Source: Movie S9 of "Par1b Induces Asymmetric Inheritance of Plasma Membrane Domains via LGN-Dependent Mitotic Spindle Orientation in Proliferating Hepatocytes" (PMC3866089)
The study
The authors examine how the mitotic spindle and cell division are oriented relative to apical–basal polarity in hepatocytes, using liver tissue and polarized cell lines, and test the roles of the proteins Par1b and LGN. Hepatocytes form apical lumens (bile canaliculi) between neighbouring cells.

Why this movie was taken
It is a live confocal time-lapse of cultured WIF-B9 hepatocyte-line cells, followed through a division; 10 min per frame, played at 10 frames per second. The paper cites it when describing cells with Par1b knocked down or expressing a dominant-negative Par1b (Par1b-DN), but the caption does not say which treatment, if any, this cell had. The caption gives no colour key. For WIF-B9 cells the paper describes DPPIV-TagRFP (DPPIV marks the apical membrane), GFP or GFP-tagged constructs, and DRAQ5 (DNA); which of these are present here, and in which colour, is not stated. Single panel; no scale bar or clock is given.

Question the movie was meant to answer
When a WIF-B9 cell divides, how is its apical plasma membrane distributed between the daughter cells?

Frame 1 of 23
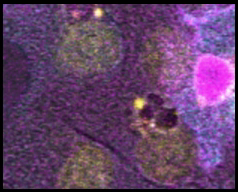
WIF-B9 cells are a hepatocyte-derived line that builds its apical surface not as a free top but as lumens between neighbours, the equivalent of bile canaliculi. DPPIV reaches this apical membrane and is retained there, while tight junctions separate it from the basolateral surface. Division challenges this arrangement: the spindle and cleavage plane determine whether the daughters share the lumen membrane or one inherits it all. In other work, cortical LGN helps anchor spindles, and Par1b is needed for hepatocyte-like polarity in WIF-B cells [PMC4582071], so perturbing Par1b could change the outcome. This cell's treatment is not stated, but the paper's Movie S4 shows the same field as brightfield and chromatin, labelled simply as WIFB. Its clock runs at 15 min per frame where this caption says 10, so the times given here follow the caption and may be too short.

At the start, the cells form a confluent sheet, and the large, round, weakly labelled bodies are probably interphase nuclei of neighbours. One cell carries much stronger diffuse label, presumably because it expresses an introduced construct, and it borders or contains an intense, sharply bounded compartment with a brighter rim on part of its edge. I read this as an apical lumen rich in DPPIV, seen partly face-on; a strongly labelled nucleus is the alternative, and whether it changes at division should help decide. Nearby dark vesicles, with bright granules beside them, may be vacuoles, lipid droplets or a small unlabelled canaliculus. No condensed chromosomes, spindle or furrow can be identified, so division has not visibly begun.

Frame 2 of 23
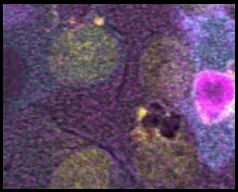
The lumen-like compartment remains enclosed by the strongly labelled cytoplasm, but its middle is now dimmer than its periphery. That favours my reading of an apical lumen: DPPIV is anchored in the membrane, so a section through the cavity should show a bright wall around a weaker interior, whereas a face-on section through the wall looks evenly filled. A nucleus with a weakly labelled interior is not yet excluded.

The lumen probably did not remodel much in these 10 minutes. Neighbouring nuclei and some dark cell borders are also better defined, so the optical section has probably shifted relative to the sheet, and the dimmer centre need not mean that membrane or marker was lost.

The neighbours' nuclei stay round and intact, as expected in interphase. The strongly labelled cell shows no clear rounding, chromosome condensation or furrow, so its apical membrane has not visibly begun to be partitioned.

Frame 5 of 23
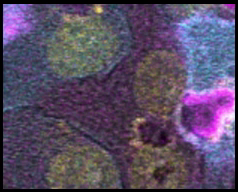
The apical lumen is changing shape while the cells around it remain in interphase. Over the first 20 minutes its weakly labelled interior widened within a bright wall, and in the last 10 minutes the compartment became bent, with strong label along two sides and only a thin, pale edge on the side facing the vacuole-bearing neighbour. This supports the lumen reading over a nucleus. If the label is DPPIV, the uneven wall could mean that the adjoining cells contribute different amounts of labelled apical membrane, or that the section cuts the wall obliquely in some places.

Apical actomyosin tension, fluid secretion or pushing by neighbouring cells could bend a lumen this quickly. The nearby nuclei shift in different directions, so the cells probably move within the sheet, though a focus change may contribute. The visible nuclei remain round or oval, without condensed chromosomes or a furrow, so this remodelling is not yet evidence of apical membrane being divided between daughters.

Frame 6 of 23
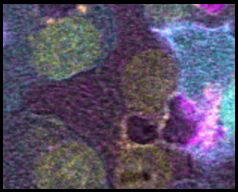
The lumen has changed shape again. In 10 minutes its smooth, strongly labelled wall has given way to a ragged band on the side of the brightly expressing cell, while the dark cavity keeps only a thin, pale edge toward the vacuole-bearing neighbour. If the strong label is DPPIV, that band is probably apical membrane cut obliquely, perhaps with folds or vesicles just beneath it, since it overlaps the cell's diffuse label. Retrieval of apical membrane into the cell would look similar, and one optical section cannot separate the two.

The neighbour's dark vacuole now has a clear pale rim, and only a narrow partition separates it from the lumen. It could be a large vacuole or a second, weakly labelled lumen, and the two have not visibly joined.

The nuclei have moved mostly together, so field drift explains much of the displacement, though not the altered wall. Those in view remain intact, and division is still not identifiable.

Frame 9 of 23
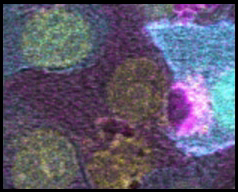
The apical lumen rounds up rather than dividing. Over 30 minutes its bent, two-lobed cavity becomes a compact oval, as expected if wall tension smooths it or fluid leaves, though a changed section could contribute. The strong label persists as a granular band between the cavity and a smooth, bright body that is probably the expressing cell's own nucleus, which makes the nuclear reading of the lumen unlikely. If the label is DPPIV, such a lasting band suggests a subapical pool of vesicles as well as the obliquely cut membrane I proposed earlier.

The neighbour's vacuole separates from the lumen, then shrinks abruptly in the last 10 minutes to a flattened remnant. It may have emptied or left the focal plane; no fusion with the lumen is visible.

The nucleus beside that remnant now looks coarser and less regular. Early chromosome condensation is possible, but so are deformation or a focus shift. No spindle or furrow is identifiable.

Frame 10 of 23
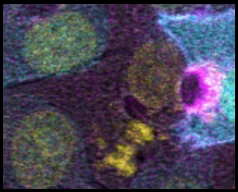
The cell beside the small dark vacuole has entered mitosis. The nucleus that looked coarse 10 minutes ago has lost its outline, and its DNA is now packed into a few intense, irregular clumps with small outliers. This supports early chromosome condensation over deformation or a focus shift in the previous frame. The signal is probably DRAQ5-stained chromatin, and loss of the nuclear boundary suggests that the envelope has broken down. I read this as prometaphase, with chromosomes being captured by spindle microtubules but not yet aligned. The two main masses could be one arrangement cut by the section, so they need not be separating sets.

The adjacent nucleus stays round and uncondensed, so only one nucleus has visibly entered mitosis.

The lumen keeps its dark cavity and strong apical band, so its membrane has not visibly been partitioned. The mitotic cell is not the brightly expressing one I first watched, and whether it borders this lumen is unclear. The small dark vacuole is now a compact, slanted oval, so it has not disappeared, but its section is still only about half what it was 20 minutes ago. A lasting decrease as the cell enters mitosis fits squeezing by the rounding cell or loss of contents, though a changed section remains possible.

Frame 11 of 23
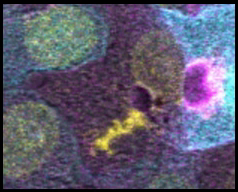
The mitotic cell has gathered its chromosomes into a plate. The separate clumps of 10 minutes ago now form one narrow, slightly curved band with a few irregular projections, so the cell has gone from prometaphase to metaphase or nearly so. This supports the reading that the two masses were parts of one unaligned set, not separating sets. Underneath, kinetochore microtubules are probably balancing sister chromatids between opposite poles. The dim zone on the plate's concave side could be spindle-occupied cytoplasm, but no spindle is directly resolved.

The spindle axis should run roughly perpendicular to this band. One end of the plate lies beside the dark vacuole and points toward the labelled lumen; cleavage along that line could split a lumen-facing surface between daughters, if this cell has one there and the spindle does not rotate.

The lumen's cavity looks larger, with a hazier interior, perhaps from swelling or a shifted section. Its strong apical band persists, and no chromatid separation or furrow is visible.

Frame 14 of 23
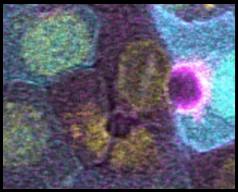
The mitotic cell has separated its chromosomes and largely completed cleavage. Its plate first tightens into a straight bar, as expected when all kinetochores are under tension. Ten minutes later, the chromosomes lie in an open ring, probably anaphase sets cut obliquely, while the cell bulges and dark gaps open along its edge, consistent with cortical contraction. Now two paler, diffuse DNA masses suggest decondensing telophase nuclei, and a thin line between them is probably the new daughter–daughter membrane.

That line meets the dark compartment touched by one end of the metaphase plate, so both daughters appear to border it. This favours a small lumen over the vacuole I proposed earlier. The paper's Movie S4 follows this same division, marks this compartment as the bile canaliculus and scores the division as symmetric. No strong apical label lines it here, so the movie itself shows a shared cavity rather than shared DPPIV. The cavity's section is still well below its pre-mitotic size.

The brightly labelled lumen becomes rounder and keeps its strong rim beside the expressing cell, with no visible partitioning by this division.

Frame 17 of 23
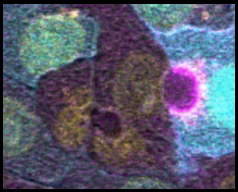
The two daughters are returning to interphase and rebuilding their contacts around the dark compartment. Over 30 minutes their DNA masses become smoother and fuller, as expected when envelopes re-form and chromatin decondenses. The gaps opened during cleavage close into a thin border between one daughter and the neighbour beside the labelled lumen, while that daughter spreads to a broader, angular outline, probably as cortical tension falls and adhesion recovers.

The compartment persists where the daughters and this neighbour meet and widens by about half, back to roughly its pre-mitotic section. Relief from the rounded mitotic cell, or renewed secretion behind resealed junctions, could refill it, and this strengthens the case for an intercellular lumen over a vacuole. Its division looks uneven: one daughter touches a narrow end, while the other's nucleus curves around much of its wall. Both may therefore keep some apical membrane, in unequal shares, but without strong wall label or other optical sections the shares are a guess.

The brightly labelled lumen also enlarges, by roughly 40% in section, and keeps its strong band on the expressing cell's side. The non-dividing neighbour lies between it and the daughters, so this division has not visibly partitioned it.

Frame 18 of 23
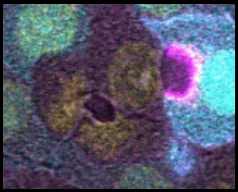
The two daughters and the non-dividing neighbour now meet around one small cavity, much as hepatocytes share a bile canaliculus. The compartment changes from an irregular shape to a smooth oval with a thin, pale rim, and a line from its edge runs between the daughters' DNA masses. This supports both daughters keeping part of its wall. Another border separates the lower daughter from the neighbour. Junction maturation and renewed tension probably smooth the wall, but older borders have faded, so a changed section could explain some of this.

The brightly labelled lumen flattens where it faces the neighbour, whose rounded nucleus lies close behind, so crowding may press on it. Strong label still follows only the expressing cell's side. If it is DPPIV, the neighbour probably lacks tagged protein. The daughters are similarly dim, so missing label around their cavity does not count against an apical membrane there. One section still cannot establish their shares.

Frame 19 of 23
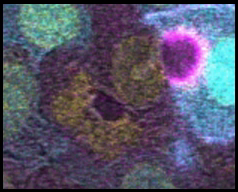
The daughters and the non-dividing neighbour still enclose the small cavity, but its shape has not settled. The smooth oval of 10 minutes ago is angular again and hazier inside, so my earlier reading of a wall smoothed by junction maturation is weakened. Shifting tension from the three cells, or a slightly different section, explains this better.

The thin border between the neighbour and the lower daughter remains, whereas the line between the daughters is no longer distinct and their DNA masses nearly meet in an arc around the cavity. The daughter–daughter membrane probably lies oblique to the section. Furrow regression, which would leave a binucleate cell, cannot be excluded from this frame alone.

The labelled lumen rounds up from its flattened form, while the neighbour's nucleus beside it becomes more tapered. Both suggest that local crowding changes their shapes. Strong label still follows the expressing cell's side, so the lumen's apical membrane has not visibly been redistributed to the daughters.

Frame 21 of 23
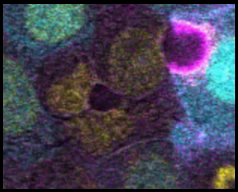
The two daughters are now clearly separate cells around the shared cavity. The border between their nuclei, indistinct 20 minutes ago, now runs from the cavity beneath the upper daughter's nucleus to the outer edge of the pair. This makes the furrow regression I raised earlier unlikely; the membrane was probably oblique or out of focus, and the section now looks sharper. Two more thin borders separate the daughters from the non-dividing neighbour, so three cells converge on the cavity. Both daughters thus probably hold part of its wall, though without strong label its apical identity is still inferred.

In the large lumen, the strong label ends abruptly where the expressing cell meets the neighbour, whose pale-rimmed side bulges outward. If the label is DPPIV, each cell keeps its own apical membrane, with tight junctions probably at these edges.

An intense, curved DNA mass appears at the field's edge, possibly another mitotic cell, or a dying one with condensed chromatin.

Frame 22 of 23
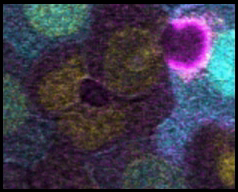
The expressing cell is yielding to an unlabelled cell beside it, while the daughters keep their shared cavity. In 10 minutes the unlabelled cell bulges inward, bending part of the expressing cell into a narrow, curved arm. That cell's DNA mass goes from an intense curve to a broader, paler body, its peak falling from about 3.9 to 2.8 times that of a nearby interphase nucleus. The watched cell's chromatin fell over the same range as it went from plate to anaphase and telophase, so this cell is probably leaving mitosis, though chromosomes turning relative to the section could look similar. Its smooth outline makes a dying cell less likely. Shape change during division could push the border this way, but so could cell movement or a changed section.

The daughters' nuclei look fuller and smoother, and the border between them still reaches the cavity, whose size is nearly unchanged. This further supports completed division, with both daughters contributing to its wall. Daughters and cavity shift away from the labelled lumen together, as joined cells would.

The labelled lumen's strong rim looks crisper but still stops at the neighbour, so its apical membrane stays unpartitioned.

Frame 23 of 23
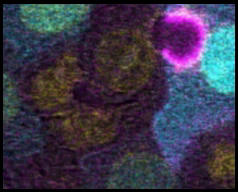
The daughters end the movie as two interphase cells still meeting at the small cavity. Their nuclei remain separate and uncondensed, and a thin border still runs between them to the outer edge of the pair. The cavity loses its crisp outline, shrinks by over a third in section and trails into a narrow dark cleft beneath the neighbour's nucleus. It may be flattening, but a slightly different section would look the same.

The border between the expressing and unlabelled cells relaxes only in part: the arm broadens, but elsewhere the unlabelled cell holds its advance. That cell's DNA is now broader and paler still, though about twice as intense as a nearby interphase nucleus, much as the watched cell's was soon after division. This continues the probable exit from mitosis, although only part of the cell is in view and a second daughter cannot be seen.

The labelled lumen keeps a strong, open-sided rim on the expressing cell only, and the non-dividing neighbour still lies between it and the daughters. This division therefore left that lumen visibly unpartitioned. Both daughters still share the small cavity, which the authors mark as the canaliculus in Movie S4, so its membrane was probably inherited by both, though no label here measures the shares.

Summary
WIF-B9 cells build bile-canaliculus-like lumens between neighbours, so spindle and furrow position decide which daughters keep lumen-facing membrane. Over 220 minutes by the caption (330 by the clock on Movie S4, which shows the same field), two cavities behave differently. The large lumen, strongly labelled (probably DPPIV) on the expressing cell's side, opens in section, bends by 40 minutes, then rounds and enlarges. Its ragged band of label becomes a crisper, open-sided rim, and the lumen is never visibly partitioned.

Nearby, an unlabelled cavity loses about half its section at about 80 minutes as an adjacent nucleus coarsens. That cell reaches prometaphase at 90 minutes and metaphase by 100, with one end of its plate beside the cavity. Its chromosomes probably separate around 120 minutes, and by 130 a thin border between two telophase DNA masses meets the cavity. The cavity regains its earlier size by 160 minutes, as the daughters rebuild contacts with a non-dividing neighbour. Their border blurs at 180 minutes but is clear at 200, arguing against furrow regression. At 220 minutes both still meet at the cavity.

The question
The apical membrane facing the small cavity appears to go to both daughters, perhaps unequally. Frame 11 shows the plate's end beside the cavity, frame 14 the new border reaching it, and frames 17–23 both daughters remaining there. Frame 21 shows the separating border best; frame 19 is ambiguous. The authors' Movie S4 marks this cavity as the canaliculus in the same division and scores it symmetric. In another hepatic line, Can 10, spindles mostly parallel to the canaliculus likewise gave both daughters a share in 66% of divisions [PMC13215057]. The small cavity's wall shows no strong apical label here, and one optical section cannot measure each share. The strongly labelled lumen does not settle the matter, because a non-dividing cell lies between it and the daughters. The dividing cell shows no detectable construct and Movie S4 labels the cells simply as WIFB, so it is probably unperturbed; one such division says nothing about Par1b's role.

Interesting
1. The small cavity shrinks by about half as chromatin begins to condense, stays small through telophase, then refills. Mitotic rounding may squeeze it, or its junctions may leak. Confidence is low to moderate: the change lasts several frames, but focus could contribute, and a larger canaliculus beside another dividing cell in Movie S4 shrinks far less. Z-stacks with membrane and ZO-1 markers, with and without myosin inhibition, would test it.

2. Strong label covers only the expressing cell's side of the large lumen and ends abruptly at the neighbour. Tight junctions probably keep each cell's apical protein on its own membrane. I am fairly confident of the pattern, less of the cause. Mixing cells with differently tagged DPPIV, then photobleaching one wall, would test for exchange.

3. The large lumen's label changes from a ragged band at 50 minutes to a crisper rim by 130, with granular label still outside it. Subapical vesicles may fuse with the membrane, or an oblique wall may have turned edge-on. Pericanalicular vesicles are known in WIF-B cells [PMC1208912], and Movie S4 shows bright granules around other canaliculi too. Confidence is low. Three-dimensional imaging with Rab11a and surface-only DPPIV labelling could separate these.

